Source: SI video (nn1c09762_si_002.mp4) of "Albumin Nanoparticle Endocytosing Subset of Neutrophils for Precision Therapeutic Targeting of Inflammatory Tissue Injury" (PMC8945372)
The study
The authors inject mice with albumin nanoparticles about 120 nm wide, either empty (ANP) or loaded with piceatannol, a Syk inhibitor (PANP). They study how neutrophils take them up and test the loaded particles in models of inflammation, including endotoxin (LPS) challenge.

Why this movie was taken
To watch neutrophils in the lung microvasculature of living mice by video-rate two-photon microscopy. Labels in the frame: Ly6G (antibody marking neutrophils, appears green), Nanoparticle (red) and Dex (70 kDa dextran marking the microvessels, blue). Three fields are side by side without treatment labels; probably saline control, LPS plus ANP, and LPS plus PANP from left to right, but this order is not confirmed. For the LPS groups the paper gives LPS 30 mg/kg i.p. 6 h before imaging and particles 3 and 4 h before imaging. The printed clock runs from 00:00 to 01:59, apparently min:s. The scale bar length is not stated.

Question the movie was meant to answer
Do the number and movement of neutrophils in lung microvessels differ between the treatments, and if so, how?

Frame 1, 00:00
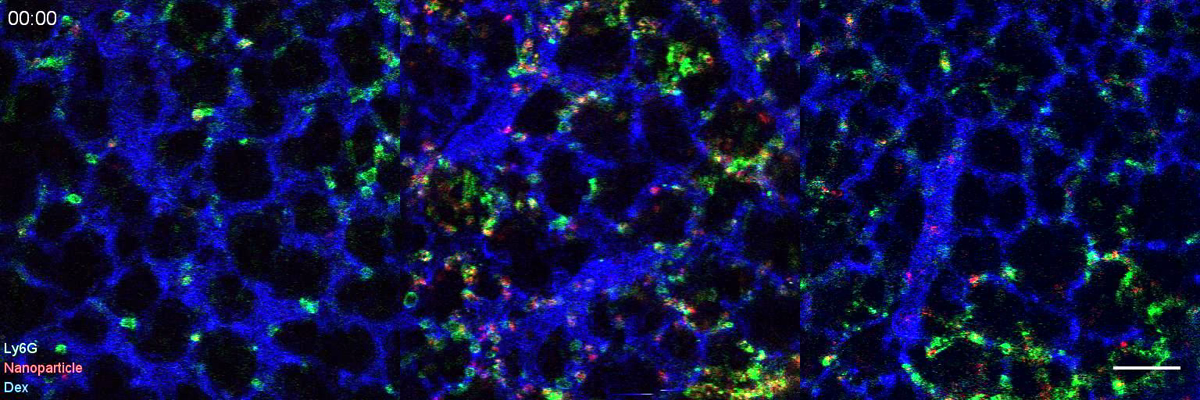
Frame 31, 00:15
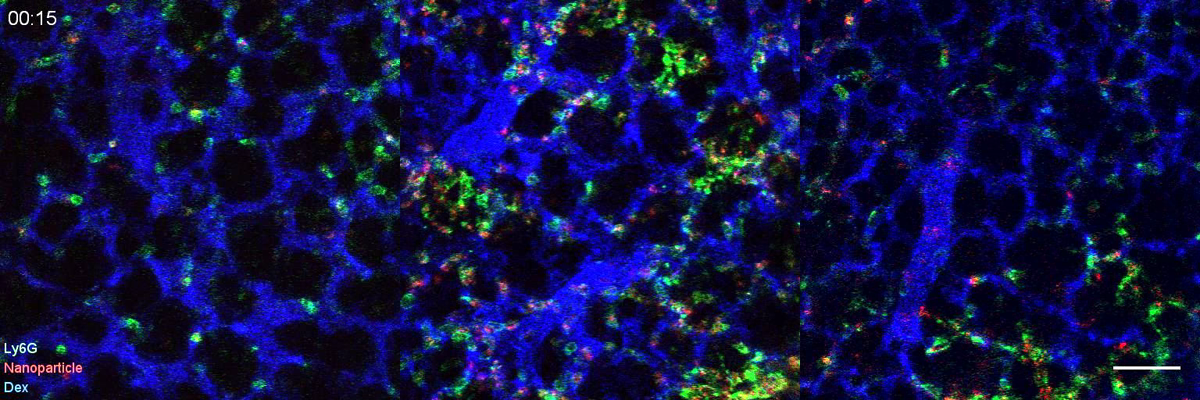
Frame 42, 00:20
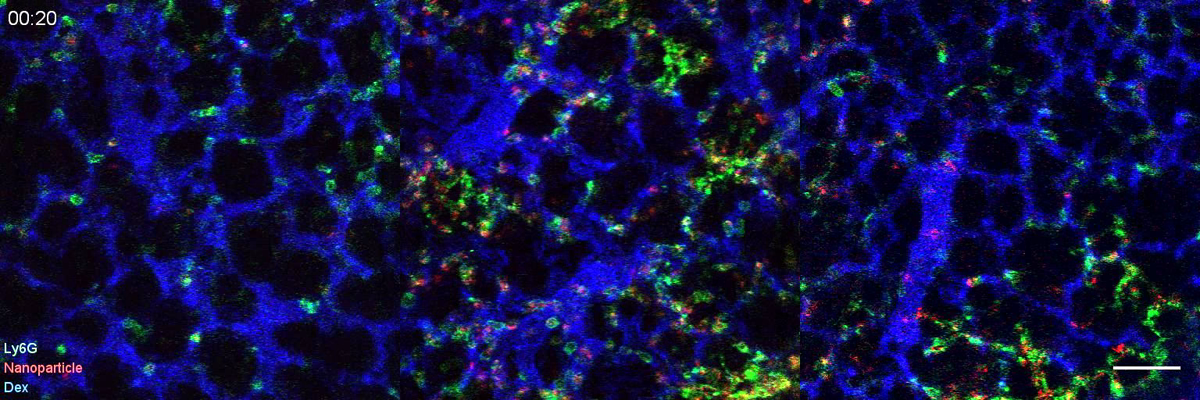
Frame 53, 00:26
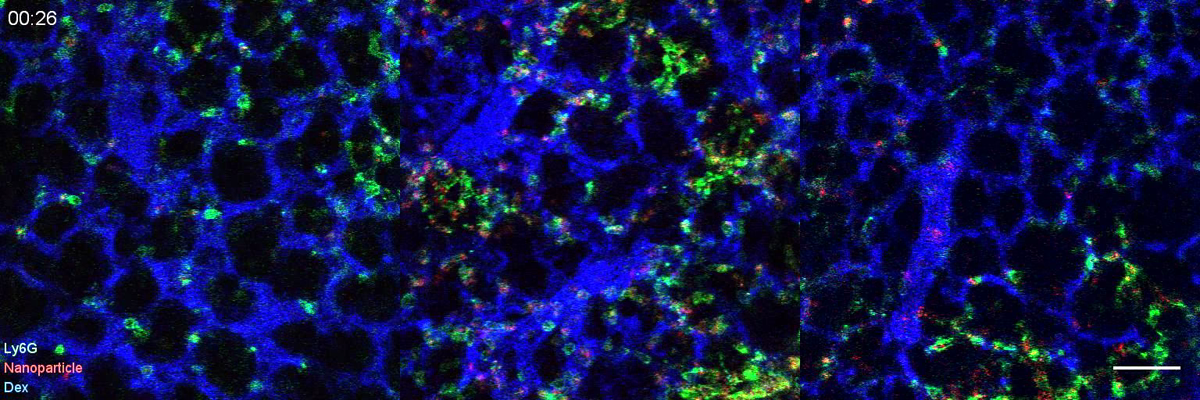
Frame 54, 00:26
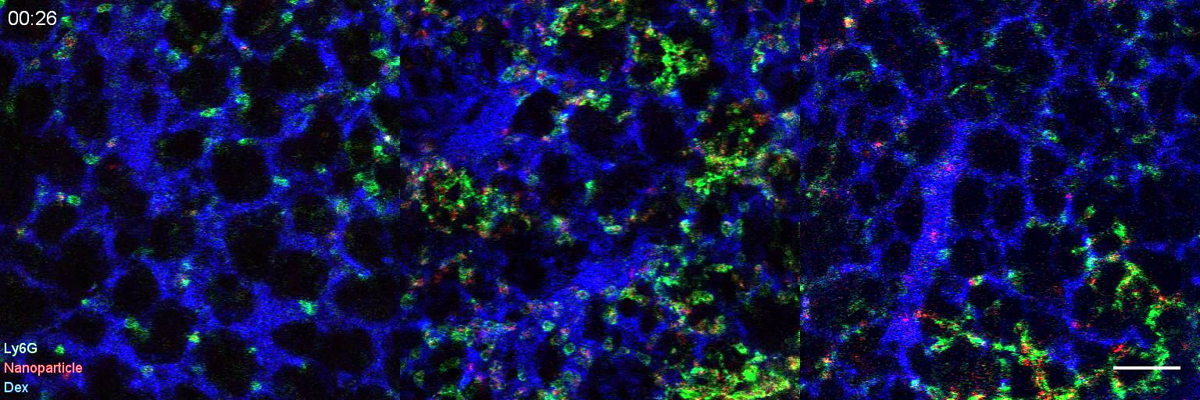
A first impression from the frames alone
A Ly6G-poor particle deposit creeps along the vessel in stages, in the same direction as the neutrophils and close to one of them. Seen: the middle deposit shifts along the vessel in the first half minute, nearly stalls until about 01:25, then advances again to the end, by more than two cell diameters in total, while alveoli and branch points keep their places. The Ly6G ring beyond it moves the same way, and the gap between them narrows only modestly. The signal lies beside the rings rather than inside them. Inference: a particle-laden, Ly6G-negative crawling leukocyte (for example a monocyte), a platelet-neutrophil aggregate, or material dragged on a tether. A deposit fixed in endothelium would not travel. This matters because particle signal is meant to report neutrophil uptake.

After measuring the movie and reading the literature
A creeping nanoparticle spot without detectable neutrophil label
In one lung vessel of one mouse, one clump of injected nanoparticles crept about 18 micrometres in two minutes without detectable neutrophil stain, so a moving particle spot is not always proof of a neutrophil that took particles up.

Limits first. This is one clear case: 1 of 8 low-green tracks among 24 red tracks in one field of one movie. The tests that would identify it (monocyte reporter, platelet label, depth stacks) cannot be run. The field's treatment is not labelled.

Seen. In the wide dextran-filled vessel, one nanoparticle spot travels 18 µm in two minutes after registration on the tissue, with an error near 0.4 µm. A Ly6G-positive cell in the same vessel stays within 2.8 µm throughout, and septal patches keep residuals of at most 2 px. The kymograph shows one continuous line. Drift, or fixed deposits coming into focus in turn, cannot explain it.

The first reading needs correction. The motion has two phases, not three: 0.07 µm/s until 88 s, then 0.43 µm/s. The distance is about 1.7 neutrophil diameters, not more than two. The neighbouring ring moves a similar distance the same way. Their speeds do not match at the same moment (r = 0.03), but resemble each other if the spot lags by 18-24 s (r up to 0.87). Smooth curves with one run each give such values by chance (95% range -0.78 to 0.79), so a link is neither shown nor excluded.

The Ly6G-poor claim holds for most of the movie. The spot's green is what red bleed-through predicts, leaving about 2 grey levels or less. The same fit finds a dim neutrophil in that vessel at 44 and an artificial ring of 5 levels. In the last 30 frames a residual of 3.6 (1.6-6.4) appears, with green cells close by.

Untested. A cell body is not shown: the spot is 5-6 µm wide with a weak dextran shadow. I favour a particle-laden, Ly6G-negative leukocyte, probably a monocyte, at about 0.5. Its speed of 8-9 µm/min fits lung monocytes but also lung neutrophils. A dragged or tethered clump (about 0.3) and a neutrophil lacking label (about 0.17) remain.

Known. Carlin et al. showed kidney monocytes crawling with beads as cargo. New here would be only the setting: lung and albumin nanoparticles. The source paper tracks only Ly6G+ cells (Fig 7) and reports 97-99% of particle-positive lung leukocytes as neutrophils (Fig 1). One exception does not contradict that; it only warns against scoring every moving red spot as neutrophil uptake.

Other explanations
1. Particle clump or particle-platelet aggregate, moved by flow along the wall or pulled on a tether, possibly by the neighbouring neutrophil. About 0.3. For: small, weak shadow, late run at 0.43 µm/s, same direction as the ring; deposit speed resembles ring speed 18-24 s earlier (r 0.75-0.87). Against: no match at zero lag; gap between centres varies between about 12.5 and 18 µm, which a short rigid link would not allow; the lag correlation is within chance range for such smooth series. Not excluded.
2. Neutrophil with undetectable Ly6G (antibody blocked, lost or internalised, or the body out of focus). About 0.17. For: particles go mostly to neutrophils in this paper; a small residual green (3.6, CI 1.6-6.4) in the last 30 frames. Against: no disc in the other four stretches, although a dim neutrophil gives 44; Ly6G differs little between particle-high and particle-low neutrophils after LPS (arcsinh ratio -0.10).
3. Fixed endothelial deposits coming into focus in turn, or tissue drift. Below 0.03. Against: checks. The first reader's refutation test (registration) was run and did not remove the movement; the depth-stack test cannot be run.

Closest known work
Nearest: PMC3898614 (Carlin 2013; opened). Same: leukocytes crawling inside vessels with injected particles as cargo, 10-16 µm/min. Differs: kidney, steady state, cells identified by CX3CR1-GFP, 0.2-2 µm beads. Left as new, if the spot is a monocyte: albumin nanoparticles of 120 nm, lung, probable endotoxin setting; one unidentified case.
PMC5742122 (opened): review of patrolling speeds, lung 10.2 µm/min; no nanoparticles in the passages read.
PMC11615809 (opened): lung intravital imaging of quantum dots and Ly6G+ neutrophils crawling at 5.6-10.9 µm/min; no monocyte carrier in the passages read. These neutrophil speeds also match the deposit, so speed alone does not identify a monocyte.
PMC5870457 (opened): i.v. clodronate liposomes deplete lung-marginated monocytes and spare neutrophils; no tracking.
PMC8026186 (opened): two-photon of CCR2-GFP monocytes in lung grafts; no particle cargo in the passages read.
PMC8485030: not opened (search result). PMC4869713: not in the open collection.

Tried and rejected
Tissue drift: about 18 µm remains after registration; residual in septal patches 0-2 px. Three-stage motion: a second break hardly improves the fit. My first statement that deposit and ring are uncoupled: withdrawn, since zero-lag r is 0.03 but lagged r reaches 0.87, within or near the chance range. Dim Ly6G halo: suggested by a radial profile, removed by the bleed-through fit except a small residual in the last 30 frames. Dextran shadow as proof of a cell: inconclusive. Left and middle field census: printed text, dense clusters and tracking switches; not used. Tracks 'ANP+PMN' (281,172), 'bottom' and the dim cell (214,146) drift, merge or jump; their displacements are not used. Repeated frames: none found.

